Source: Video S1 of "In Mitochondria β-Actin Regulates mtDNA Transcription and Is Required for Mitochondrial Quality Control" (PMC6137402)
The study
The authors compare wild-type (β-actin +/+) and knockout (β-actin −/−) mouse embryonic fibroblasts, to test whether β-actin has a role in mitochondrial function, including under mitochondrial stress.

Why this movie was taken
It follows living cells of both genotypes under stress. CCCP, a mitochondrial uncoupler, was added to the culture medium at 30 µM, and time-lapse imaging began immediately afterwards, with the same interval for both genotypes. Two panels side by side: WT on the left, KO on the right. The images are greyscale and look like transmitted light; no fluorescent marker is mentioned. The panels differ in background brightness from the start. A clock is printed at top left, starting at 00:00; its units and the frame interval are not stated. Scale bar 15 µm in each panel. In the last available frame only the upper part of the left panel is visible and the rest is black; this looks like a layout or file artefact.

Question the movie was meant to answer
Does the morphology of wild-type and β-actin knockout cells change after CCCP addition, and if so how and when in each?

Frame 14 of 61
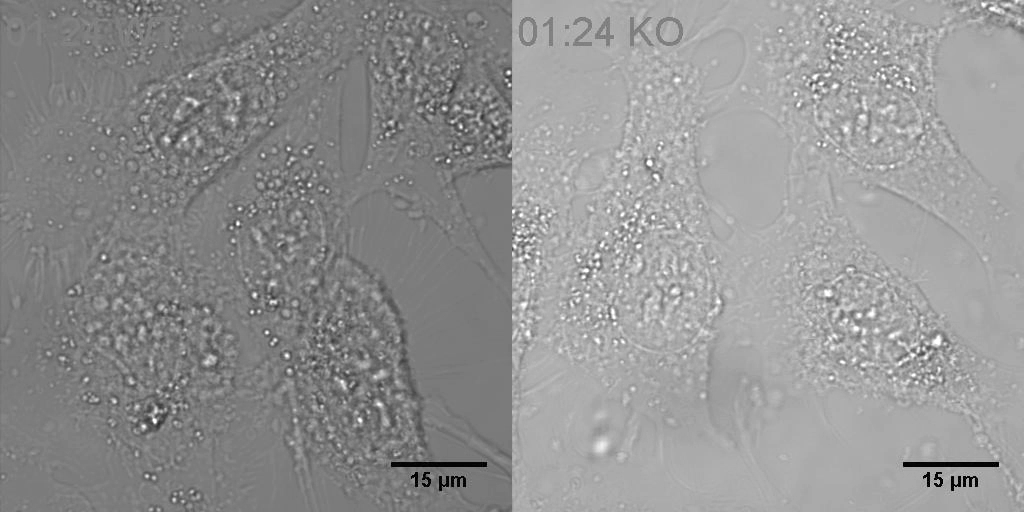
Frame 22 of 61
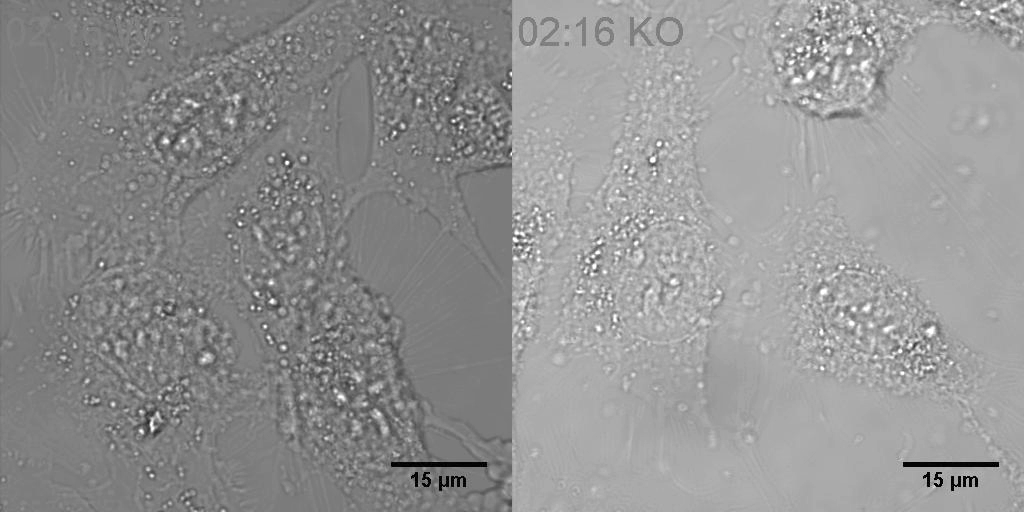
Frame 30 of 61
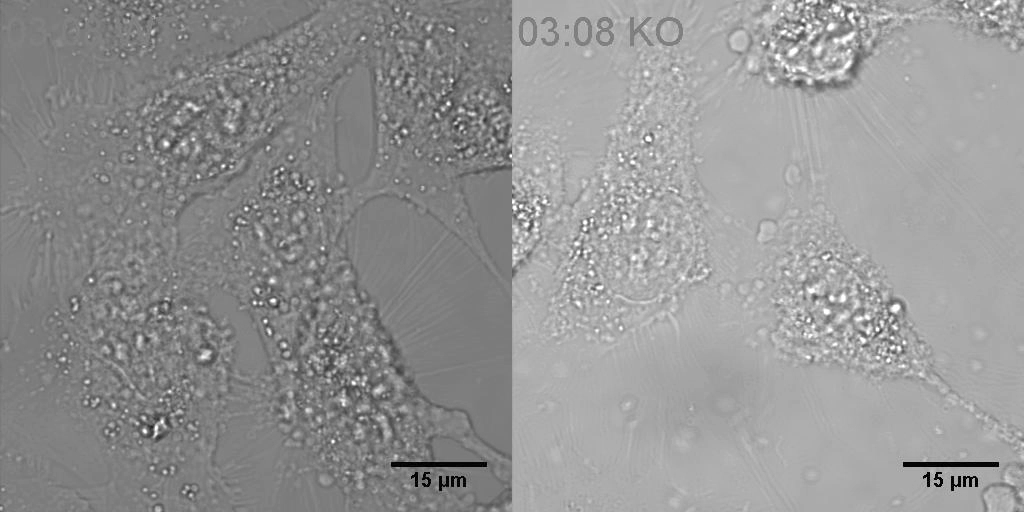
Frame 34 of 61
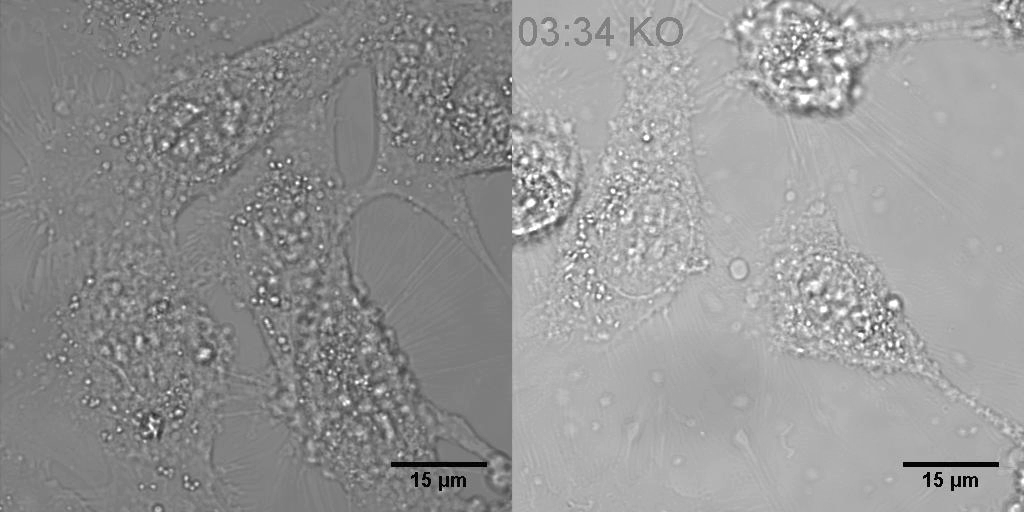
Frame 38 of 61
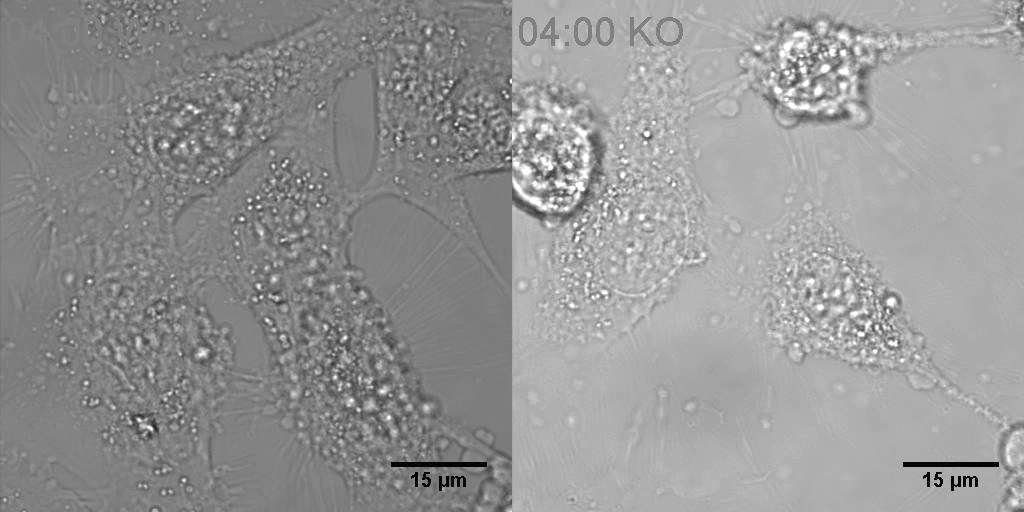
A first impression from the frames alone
A wild-type cell counted as unresponsive briefly pushes out lobes along its margin. The notes call this cell broad and quiet. In the close-up its lower margin, a smooth concave line earlier, becomes wavy from about frame 25. It carries a rounded, folded lobe at frames 26-31 and is nearly smooth again by about frames 33-37. The lobe lasts several frames, like the blebs on the knockout cells, but here it comes and goes without retraction or rounding. If it is a bleb, a β-actin-containing cortex may also fail locally and repair itself, so genotypes could differ in repair or in keeping adhesion rather than in whether the cortex is challenged. A ruffle would look similar in transmitted light.

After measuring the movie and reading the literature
A quiet wild-type cell makes one brief bulge
About three minutes after an energy-blocking drug was added, one normal mouse fibroblast that stays spread pushed out a single small bulge from its edge and took it back within about a minute, which looks like an ordinary membrane bulge (bleb) or ruffle.

What cannot be tested comes first. This is one lobe, on one of three spread wild-type cells inspected, in one movie, with no actin or membrane marker and no untreated recording. Its cause and mechanism are therefore untested.

The event itself is real. The lower edge of the upper-left wild-type cell is smooth until about frame 23, ripples faintly at 24-25, carries a rounded lobe by 26, is fullest at 27-28, flattens to a ridge at 29-31 and is smooth again by about 34. Along fixed normals the edge moves 12-14 px, about 2 um, over a stretch of about 4-5 um, while a point farther along barely moves. Sharpness is steady and drift gradual.

The clock is not defined for this video, but the supplement labels a sister series to 30:00 where the text says 30 minutes. Minutes and seconds is a good inference: the lobe grew in roughly 13-26 s and went back over about 40 s.

A rounded, granule-poor lobe with rapid outgrowth and slower recovery fits a bleb: membrane parts from the actin cortex, inflates, and a new cortex pulls it back. Blebs on adherent mesenchymal precursors, the nearest case I opened, keep a similar schedule. I put a bleb at about 52%. A ruffle or fold stays close, about 36%: the arc turns into a ridge, the lobe outlasts knockout blebs, and another quiet wild-type cell shows a fold at its edge. The margin may also not be free, since the middle cell's cytoplasm lies close.

The larger interpretation is not established, and the counts speak against parts of it. A wild-type cell in this panel retracts and blebs, so no quiet cell is needed to show that a wild-type cortex can bleb. A knockout cell also forms small blebs that come and go while it stays attached, so healing without rounding is not special to wild type here. Round knobs on the lower-left wild-type cell persist instead of resolving. My automatic trackers failed on granular or rounded margins, one of them missing this very lobe, so no rates are offered.

The paper uses the video only to say that knockout cells shrink rapidly; its opened CCCP figures show membrane potential. The finding is one new instance of a familiar behaviour. An untreated wild-type movie and a membrane plus F-actin marker would decide its cause and kind.

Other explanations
1. Membrane ruffle or lamellipodial fold, about 36%. For: spread cell, arc becoming a ridge, a fold on another quiet wild-type cell; ruffle lifetimes of about a minute are possible (general knowledge). Against: rounded outline and fast-out, slow-back course.
2. Passive mechanical relaxation or a neighbour effect, about 10%. For: the lower-right cell retracts and the middle cell lies close; the fold on the upper-right cell appears as a gap opens. Against: very local, fully reversed, rim continuous with the upper-left cell's edge.
3. Focus, drift, compression or a passing granule, about 2%. Against: no focus step, gradual drift, neighbouring margin points still.
Separate question, not exclusive: whether CCCP is involved at all. Ordinary activity is not excluded, as there is no untreated movie.

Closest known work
Nearest: PMC4773234 (opened): adherent mesenchymal precursors show spontaneous blebs mixed with lamellipodia; one bleb expands at 15-25 s and retracts at 60 s. Same: transient lobe on an adherent cell, similar timing. Differs: other cell type, no CCCP, F-actin, pERM and RhoA stained. What is left as new is only that one such lobe appears on one wild-type fibroblast after CCCP.
PMC4632591 (opened): a muscle stem cell bleb retracted over about 1 min; cortex model. No uncoupler or actin genotype.
PMC3989058 (opened): review; blebs grow without F-actin, then a cortex assembles and can retract them, the same grow-then-repair idea.
PMC5709380 (opened): rapid blebbing about 10-20 s, cortex re-forms within minutes.
PMC5363831 (not opened, abstract only): both actin isoforms in bleb-forming colon cancer cells.
Searches for uncoupler-induced blebbing returned nothing closer.

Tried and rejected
Focus change or drift as the cause: rejected. Clock as h:min: rejected by inference. Automatic lobe rates: rejected. The minimum-intensity tracker jumped to granules at some normals (0.30, 0.35, 0.50) and its 'oval R2' and 'hole top2' alarms are granules and an opening gap; it failed on retracting and knockout margins. The outermost-edge tracker caught knockout spikes but returned 0 events for this visible lobe, because granules lie outside it, so its zeros mean nothing. I replaced them with inspection by eye (a check uses every second frame, so a 1-frame event could be missed). Other movies: fluorescence only.

